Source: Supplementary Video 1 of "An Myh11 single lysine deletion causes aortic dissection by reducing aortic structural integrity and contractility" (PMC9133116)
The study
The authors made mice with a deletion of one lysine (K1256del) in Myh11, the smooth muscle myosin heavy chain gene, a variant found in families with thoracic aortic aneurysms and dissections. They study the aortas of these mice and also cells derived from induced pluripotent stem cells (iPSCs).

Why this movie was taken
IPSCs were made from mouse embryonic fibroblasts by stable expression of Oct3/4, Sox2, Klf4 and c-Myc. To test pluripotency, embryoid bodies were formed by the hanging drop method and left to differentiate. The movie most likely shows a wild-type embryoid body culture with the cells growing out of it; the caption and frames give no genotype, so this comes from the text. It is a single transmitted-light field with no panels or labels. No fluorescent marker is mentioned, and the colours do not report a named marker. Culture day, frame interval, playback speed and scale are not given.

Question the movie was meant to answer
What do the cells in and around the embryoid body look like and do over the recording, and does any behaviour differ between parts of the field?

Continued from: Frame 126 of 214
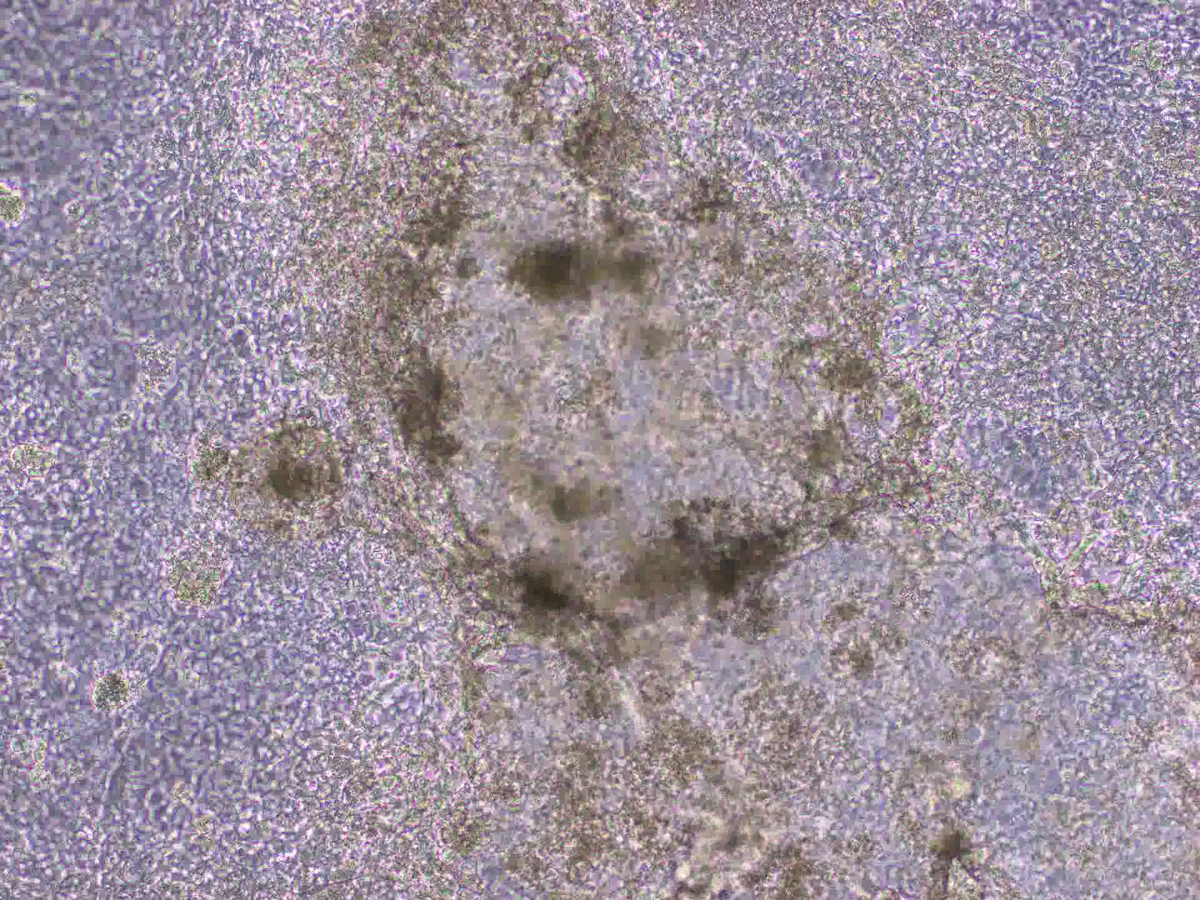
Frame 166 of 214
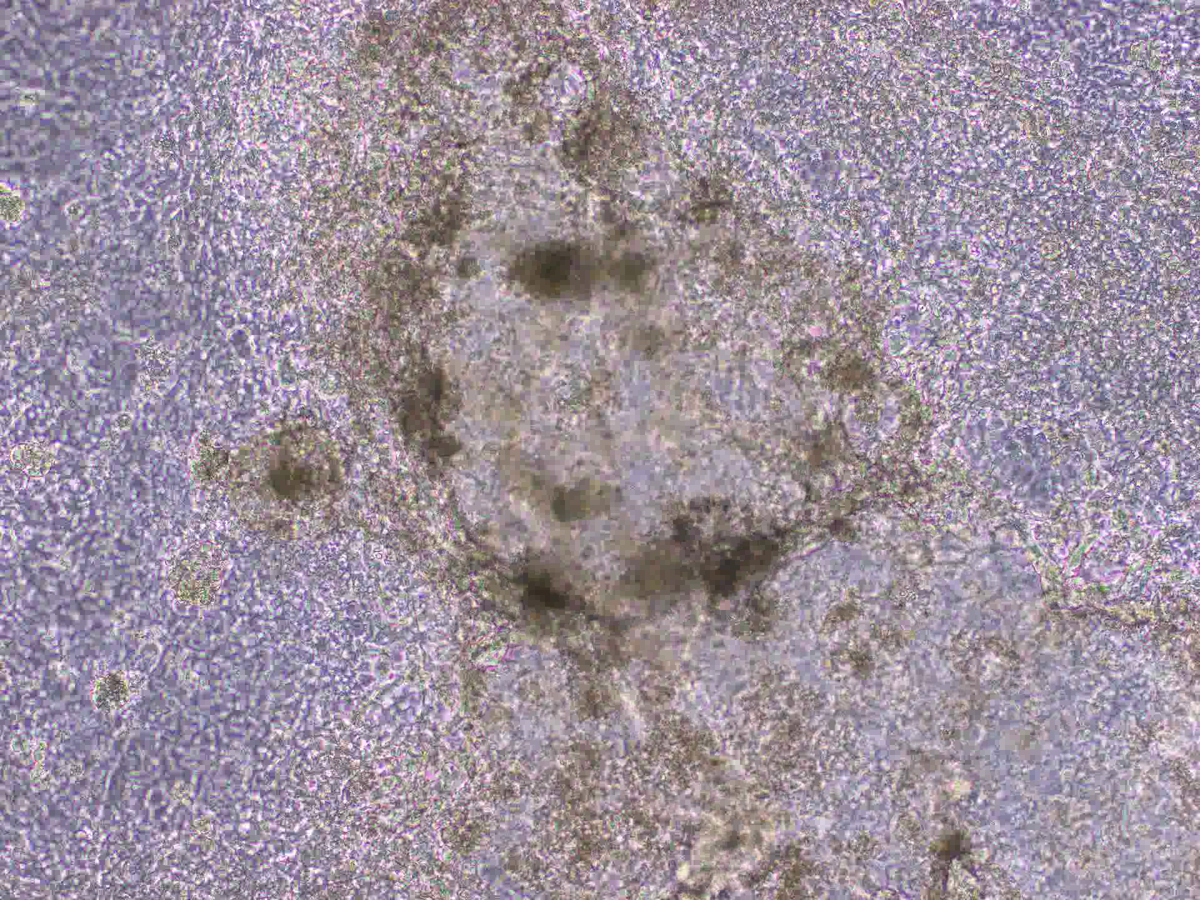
The embryoid body beats faster in this stretch, near frames 130, 143 and 156, with spacing shortened from about 15–16 frames to 12–13, and each beat keeps its strength. The column above the upper clumps now moves about three frames before the mound instead of about one and a half. The knot on the inner edge of the lower right rim, the smaller upper clump and the spot beneath it still contract almost together. The rim, right margin and branching strand follow slightly later than before, the strand by about half a frame. The tissue returns to nearly the resting form of frame 126, and the left satellite and surrounding sheet stay still.

A faster rhythm with longer internal delays suggests a change in the pacemaker, probably a shift in its site or rate, with conduction slowed because cells have less time to recover. In other stem cell-derived cardiomyocyte cultures the pacemaker region can relocate between beats (PMC8920264). If these are cardiomyocytes, Myh6 and Myh7 probably generate the force rather than Myh11, the smooth muscle myosin this study concerns, so the beating would not test Myh11 function.

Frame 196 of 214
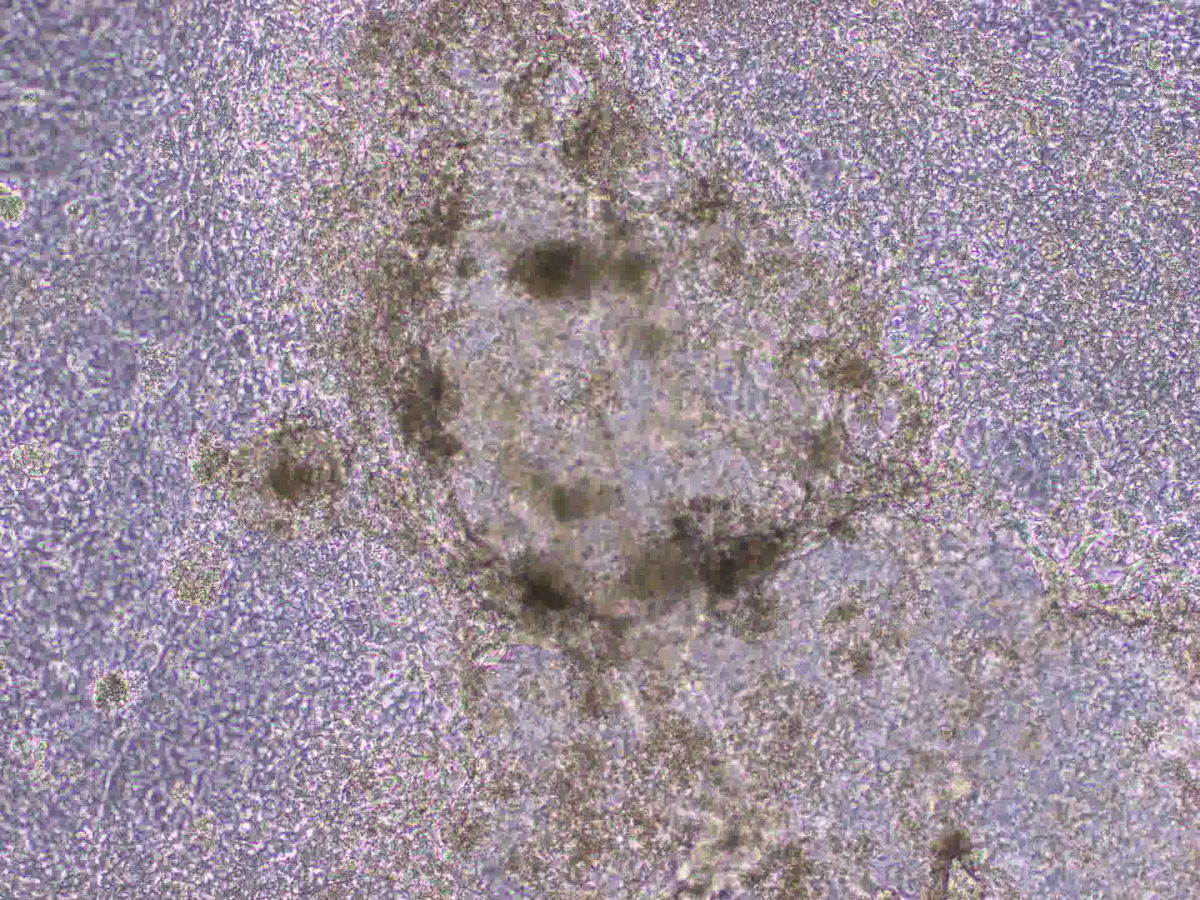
The embryoid body returns to its slower rhythm, with beats near frames 172 and 188 and spacing of about 15–16 frames. The internal timing changes back too: the column above the upper clumps again leads the mound by only about one and a half frames. The knot on the inner edge of the lower right rim and the spot beneath the smaller upper clump darken together over about four to six frames and loosen within a few more. As they relax, the lower left rim draws in along the mound's base, the right margin shifts with it, and the branching strand follows. Because this comes at a fixed delay after every beat and reaches far outside the mound, it is probably a conducted contraction rather than recoil. Between beats the tissue rests in essentially the same form as at frame 166.

The pause probably reflects channel recovery and calcium reloading, followed by slow pacemaker depolarisation towards the next threshold. The left satellite and surrounding sheet still do not join in, so the culture differs in function as well as texture. This supports differentiation into cardiomyocyte-like mesoderm, but markers would be needed to confirm that and to test for ectoderm and endoderm.

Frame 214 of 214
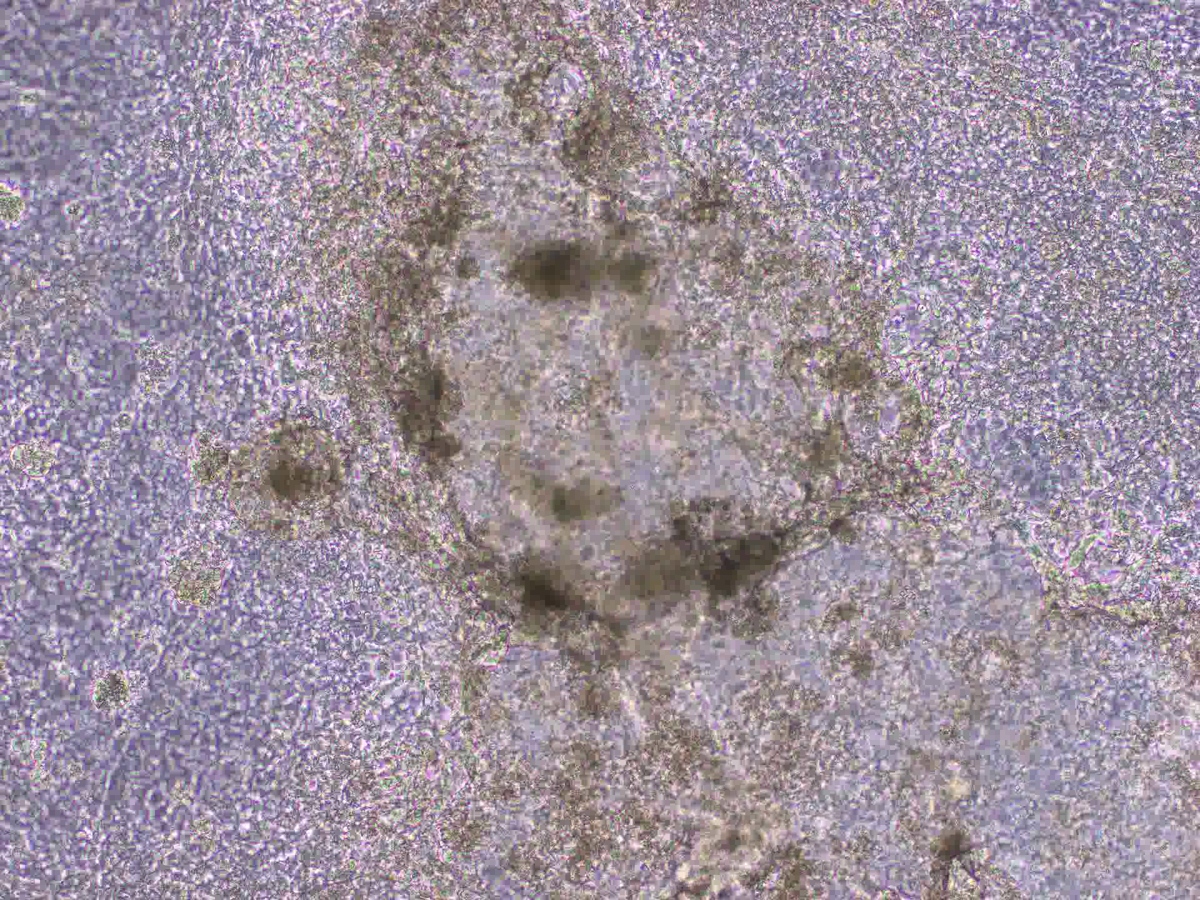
The embryoid body completes one more beat and ends the recording relaxed, in nearly the same resting form as at frame 196. The knot on the inner edge of the lower right rim darkens from about frame 200, is darkest near frame 204 and has faded by about frame 208, with the spot beneath the smaller upper clump moving alongside it. The lower left rim draws in along the mound's base and the right margin shifts from about frame 206. The branching strand moves last, peaking near frames 208–209, when the mound has already let go. This order again fits excitation passing from the mound into its rim and outgrowth better than tissue being pulled passively.

The left satellite and surrounding sheet never visibly join in, so activity stays within one connected but uneven network. Rebounding to the same shape fits calcium-driven crossbridge cycling against elastic matrix. The movie supports spontaneous, cardiomyocyte-like beating; it does not show the cells' molecular identity, calcium, voltage, beat rate in real time or the other germ layers.

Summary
The mouse iPSC embryoid body has attached and spread into a dense mound within a crowded sheet, and much of the mound and part of its outgrowth beat spontaneously. There are 14 similar beats, near frames 10, 26, 41, 57, 72, 87, 103, 118, 130, 143, 156, 172, 188 and 204. Each runs in a fixed order. The tissue column above the upper clumps moves first. The mound's interior, including the inner edge of the lower right rim, follows within about one to three frames. The lower left rim and right margin shift about four frames after the mound starts, and the branching strand in the outgrowth about six frames after, when the mound is already relaxing. The tissue then rests in nearly the same form, so beating causes no visible remodelling.

The likely mechanism is a self-paced, cardiomyocyte-like network: pacemaker cells depolarise, excitation spreads through gap junctions, calcium activates sarcomeres, and SERCA and sodium–calcium exchange then let the tissue relax while stretched matrix and junctions restore its shape. None of these molecules is measured here.

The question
The movie clearly shows a difference in behaviour: the mound and parts of its outgrowth beat rhythmically, in sequence, while the left satellite cluster and the surrounding sheet stay still. Frames 5–16 show one whole beat, from the upper column through the mound to the strand, and the same order repeats to the end.

It answers what the cells are only partly. Repeated twitching supports cardiomyocyte-like, mesodermal differentiation, but no marker confirms this. The other germ layers, and so full pluripotency, remain untested. Without a frame interval, the rate in beats per minute is unknown.

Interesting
1. The rhythm quickens briefly. Beats come about every 15–16 frames, but three successive intervals between about frames 118 and 156 last only 12–13. In those beats the upper column leads the mound by about three frames instead of one and a half, and the strand lags about half a frame more. Dropped frames should shorten such delays, not lengthen them, so a real change is likely, perhaps a shifted pacemaker with slower conduction. Relocating pacemakers are known in other stem cell-derived cardiomyocyte cultures (PMC8920264). The change in timing is clear, its cause is a guess. Timestamped voltage imaging of a wider field would test it.

2. The rim and strand contract after the mound, not with it. The delay varies by only about a third of a frame between beats, and the strand hardly moves at the mound's peak, which argues against passive pulling. Slow conduction across weakly coupled tissue is the likeliest reason; a second, entrained focus is possible. Calcium or voltage imaging, with gap-junction block or a cut between mound and strand, would separate them. Blebbistatin would show whether stretch is needed.

3. Activity did not visibly spread to the still sheet. Its cells may be non-contractile or uncoupled. The stillness is clear, the reason a guess. Staining for cardiac troponin T, connexin 43 and Myh11, plus local pacing, would test it.

